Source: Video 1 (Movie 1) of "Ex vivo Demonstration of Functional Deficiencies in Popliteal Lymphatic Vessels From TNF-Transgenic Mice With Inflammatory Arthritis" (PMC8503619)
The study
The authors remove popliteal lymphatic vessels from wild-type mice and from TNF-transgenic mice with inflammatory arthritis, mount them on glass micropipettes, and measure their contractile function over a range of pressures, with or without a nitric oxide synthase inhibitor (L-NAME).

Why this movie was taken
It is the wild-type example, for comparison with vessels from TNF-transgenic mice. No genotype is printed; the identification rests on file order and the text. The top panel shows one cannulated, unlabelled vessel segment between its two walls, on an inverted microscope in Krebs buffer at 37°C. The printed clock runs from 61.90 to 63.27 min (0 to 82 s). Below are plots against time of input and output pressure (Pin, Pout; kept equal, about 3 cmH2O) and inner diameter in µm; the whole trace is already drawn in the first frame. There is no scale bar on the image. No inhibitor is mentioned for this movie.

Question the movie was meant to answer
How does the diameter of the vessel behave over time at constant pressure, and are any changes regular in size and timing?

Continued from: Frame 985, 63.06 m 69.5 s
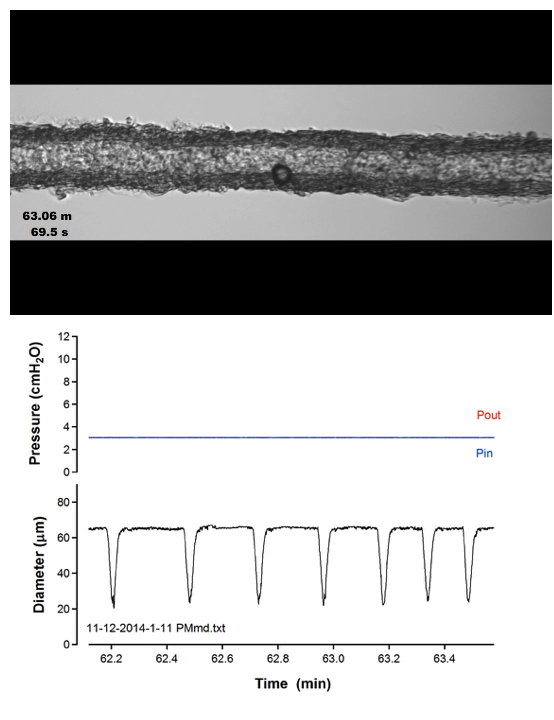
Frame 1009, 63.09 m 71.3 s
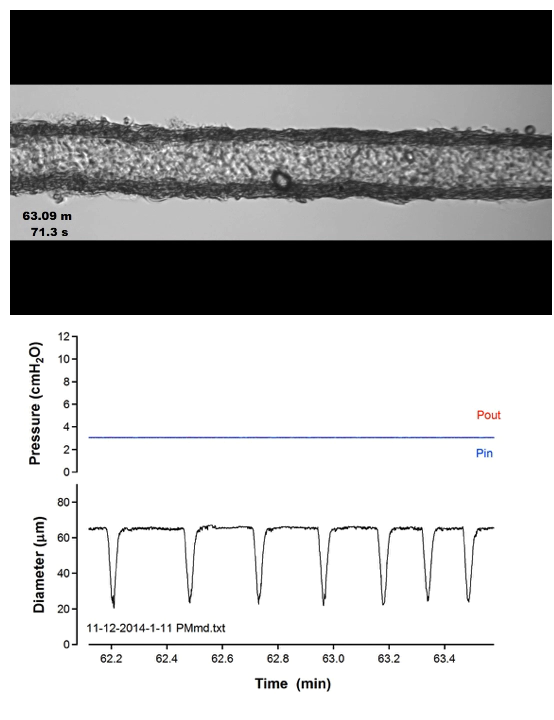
The vessel completes its sixth squeeze, and its muscle is already well into relaxation. The lumen is close to its narrowest at about 70 s, still open at roughly 40% of resting width, and regains about four-fifths by 71.3 s as the wall thins. Even the shortest rest so far has therefore allowed almost a full stroke. The matching dip on the trace is only 2–3 µm shallower than the one before, too little to show incomplete recovery of calcium handling or myosin activation.

The recovery takes about as long as in the second and fifth beats, so faster relaxation does not explain the quickening. Release is again uneven: at 71.1 s the trailing half, with its thicker walls, is at little over 60% of resting width while the rest has regained about 80%, and it is still about a tenth behind at 71.3 s. Wall cells slip slightly back along the axis near the minimum and partly return during reopening, as tension probably redistributes between unevenly relaxing stretches.

The minimum follows the last by about 9.6 s, matching the trace's fifth interval.

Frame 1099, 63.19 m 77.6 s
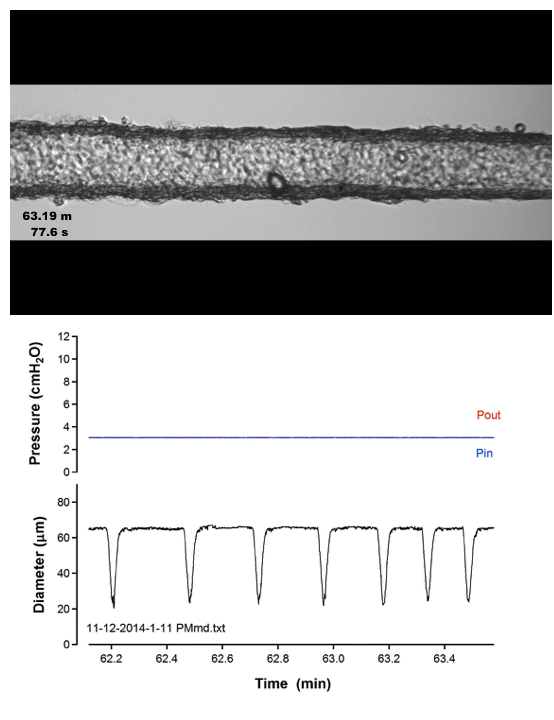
The vessel completes relaxation, rests for only about four seconds and starts its seventh systole from the opposite side. The lumen is almost fully reopened by 72.3 s and within about 2% of resting width by 73.4 s, with the wall thinned. Cells near the leading end slide back along the axis, releasing the last beat's pull.

One faint exception returns: between about 73.5 and 75.5 s the patch that contracted by itself after the second beat keeps a dent of 2–3 µm, and the middle wall is drawn toward it by 1–2 µm. This is probably a weaker version of the same local contraction. It too fails to spread, and it is nearly gone by 76.6 s.

At 77.6 s, with the lumen still at full width, cells along most of the wall have moved 3–5 µm toward the trailing end, the reverse of every earlier beat. Muscle at or near that end has probably fired first this time. The onset follows the last by just under 9 s, after 9.6 s, and suits the offset trace, which predicts a minimum near 78.8 s. Pressure and resting width stay flat, so the change probably lies in the pacemakers rather than in stretch, though their activity is unmeasured.

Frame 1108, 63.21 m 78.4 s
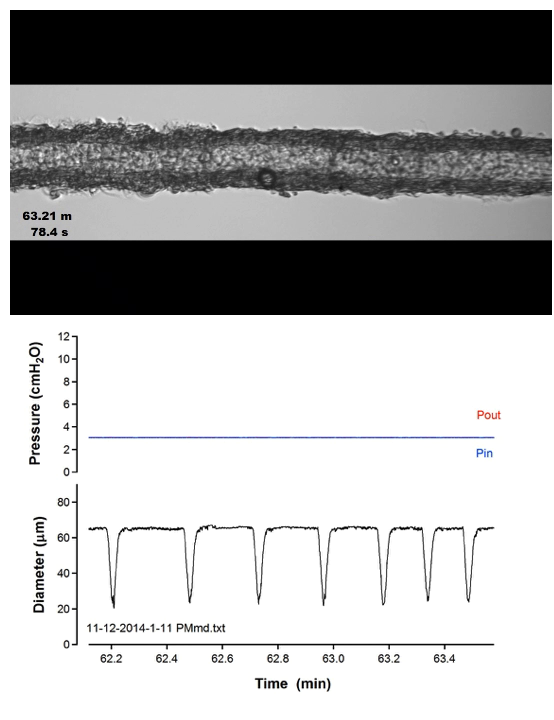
The vessel is in its seventh systole, and this contraction runs the other way along the wall. Its lumen narrows to about 87% of resting width by 77.9 s, 73% by 78.1 s and 56% by 78.4 s, while the wall thickens along the whole visible length. In the earlier beats the leading end closed first; now the trailing half is ahead, at 69% against 76% at 78.1 s and 52% against 61% at 78.4 s.

The axial pull is reversed as well. The whole wall slips toward the trailing end by 77.9 s; cells near both ends then nearly hold their place while the middle keeps moving that way, up to about 18 µm. The trailing half is therefore shortening along its axis and stretching the other, which is still weaker or later. Two independent signs agree, so a second pacemaker at or near the trailing end has probably taken this beat. In other work, isolated mouse lymphatics have at most two pacemaking sites, usually one dominant, mostly at the cannulated ends (PMC7600536).

A rest of only about four seconds has not noticeably slowed closure. The onset comes just under 9 s after the last and still suits a predicted minimum near 78.8 s.

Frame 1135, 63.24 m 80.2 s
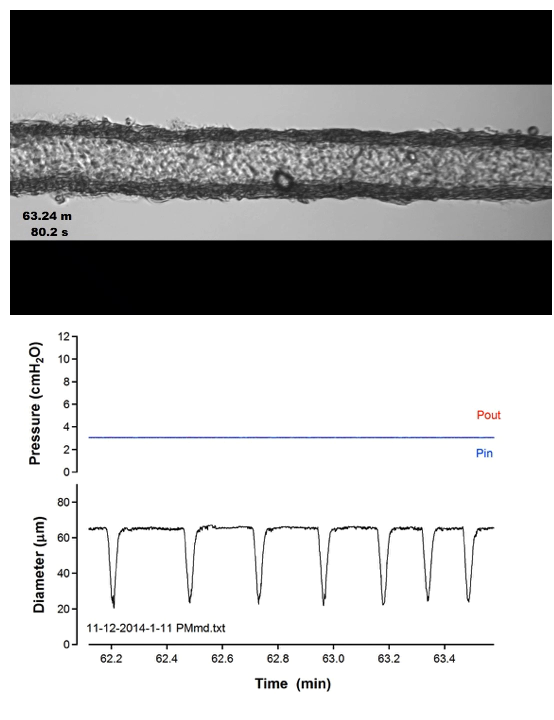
The vessel completes its seventh squeeze and its muscle is already relaxing. Its lumen is narrowest around 78.7–78.9 s, still open at roughly 40% of resting width, and regains about four-fifths by 80.2 s as the wall thins. About four seconds of rest therefore still allowed an almost full stroke, even though the contraction ran in the opposite direction. The matching trace dip, near 24 µm, is about as deep as the sixth, giving no sign that calcium handling or myosin fails to recover at this rate.

The trailing half stays narrowest, at about 45% of resting width at 79.4 s against nearly 60% elsewhere, and largely catches up by 80.2 s. It closed first this time and still reopens last, so its slow release belongs to that stretch of wall and is not a result of firing late. Meanwhile the wall swings back and is pulled about 20 µm past its resting position at the leading end by 79.7 s, as muscle beyond that end, activated last, presumably reaches its peak while the visible part lets go.

The minimum follows the last by about 8.8 s, matching the trace's final interval. So stroke size is regular but timing is not: diastole shortens at constant pressure, pointing to pacemaking rather than contractile strength.

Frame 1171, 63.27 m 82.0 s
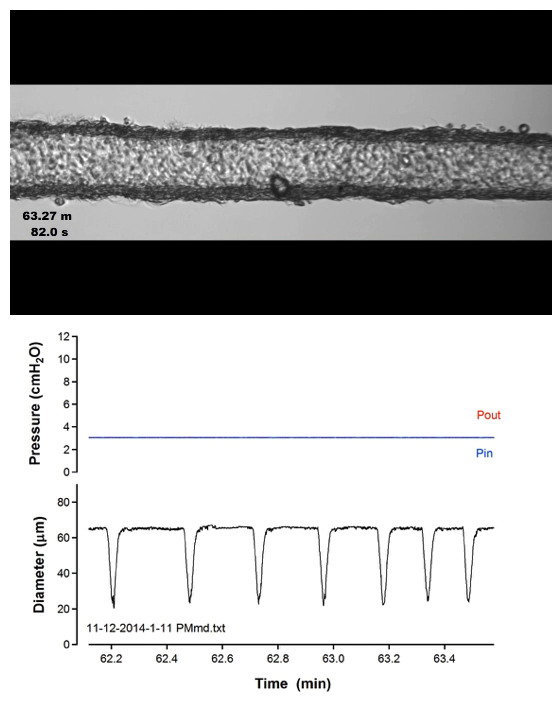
The vessel completes its seventh relaxation and enters diastole again as the movie ends. Its lumen regains most of the missing width by 81.2 s and is close to resting width by 82.0 s, about 3 s after the minimum, with the wall stretched thin and even. Reopening is as slow as after the first beat, so faster pacing has not sped up relaxation. Attached cells slide back along the axis, most near the leading end, as the muscle gives up its axial tension too.

Over 82 s, the muscle has emptied the lumen to a similar depth seven times, but intervals have fallen from 16.7 to 8.8 s, nearly doubling the rate. Each stroke still starts from almost the same refilled width at flat pressure, so the change probably lies in the pacemakers. Six beats were led from one end and the last, after the shortest interval, from the other, which fits two competing sites. Most of the quickening came while the first site still led, so the switch does not explain it. Its cause is unmeasured, and one short record cannot tell a lasting trend from a slow fluctuation in rhythm.

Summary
This popliteal collecting lymphatic pumps through its own muscle. Probably, pacemaker depolarisation triggers an action potential that spreads through coupled muscle cells; calcium enters and the wall squeezes. Voltage and calcium are not measured here. With inflow and outflow pressure equal and flat near 3 cmH2O, the muscle itself must drive each narrowing, and the pressure reopens the relaxed lumen.

The vessel contracted seven times in 82 s, reaching its narrowest near 1.4, 18.1, 33.1, 47.5, 60.4, 70.0 and 78.8 s. Each squeeze swept the visible length in about 0.1 s, closed the lumen in a little over 1 s as the wall bunched inward, never shut it completely, and took 2–3 s or more to reverse. Six beats closed first at one end; the seventh ran the other way. Between beats the lumen returned to almost the same resting width, about 65 µm on the trace, without drifting tone. Rests shortened progressively, yet strokes stayed nearly equal. In the body, with valves and enough lymph to refill it, such quickening would raise output; here no net flow was measured.

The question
At constant pressure the diameter cycles between a steady 65 µm and about 20–25 µm, which would empty roughly 85–90% of a circular lumen. Size is regular, but timing is not: intervals fall from 16.7 to 15.0, 14.4, 12.9, 9.6 and 8.8 s, so the rate nearly doubles. Matching diastoles at 0.0 and 82.0 s and similar squeezes at 46.8 and 69.5 s show the repeatability, and the seven dips on the trace agree once its axis is shifted about 0.3 min. The movie answers clearly for this vessel over 82 s. It cannot show whether the quickening lasts, is typical of wild type, or differs from TNF-transgenic vessels.

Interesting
1. The contraction changed direction. In beats one to six the wall was tugged toward one end before narrowing, and that end closed about 0.1 s early, roughly 6 mm/s if the trace sets the image scale, near the 10 mm/s known for such vessels (PMC12148206). At 77.6–78.4 s both signs reversed. Two pacemaking sites, one dominant, are known in isolated mouse lymphatics (PMC7600536). The reversal is clear in direction, though its timing is near the limit of a 0.25 s frame interval. Test with fast calcium imaging of the whole segment.

2. Pacing quickened without a change in pressure, resting width or relaxation time. The depolarisation ramp, whose slope tracks rate in mouse lymphatic muscle (PMC12425481), may steepen, perhaps through less nitric oxide or more ANO1 current, or rhythm may simply fluctuate. The quickening is certain; its cause is unknown. Test with hour-long recordings, membrane potential, L-NAME and ANO1 block.

3. The trailing half always reopened late, by about 0.2–0.5 s, even in the seventh beat, which it led. Slow release is therefore local: muscle there may clear calcium or switch off myosin more slowly, or the wall may be stiffer. In the same half, one patch contracted again by itself at 20.4–24.5 s, drawing the wall toward it from both sides, and faintly at 73.5–75.5 s, without triggering a beat. Local calcium release is a guess. Test with calcium and diameter at several sites, then passive stiffness in calcium-free buffer.

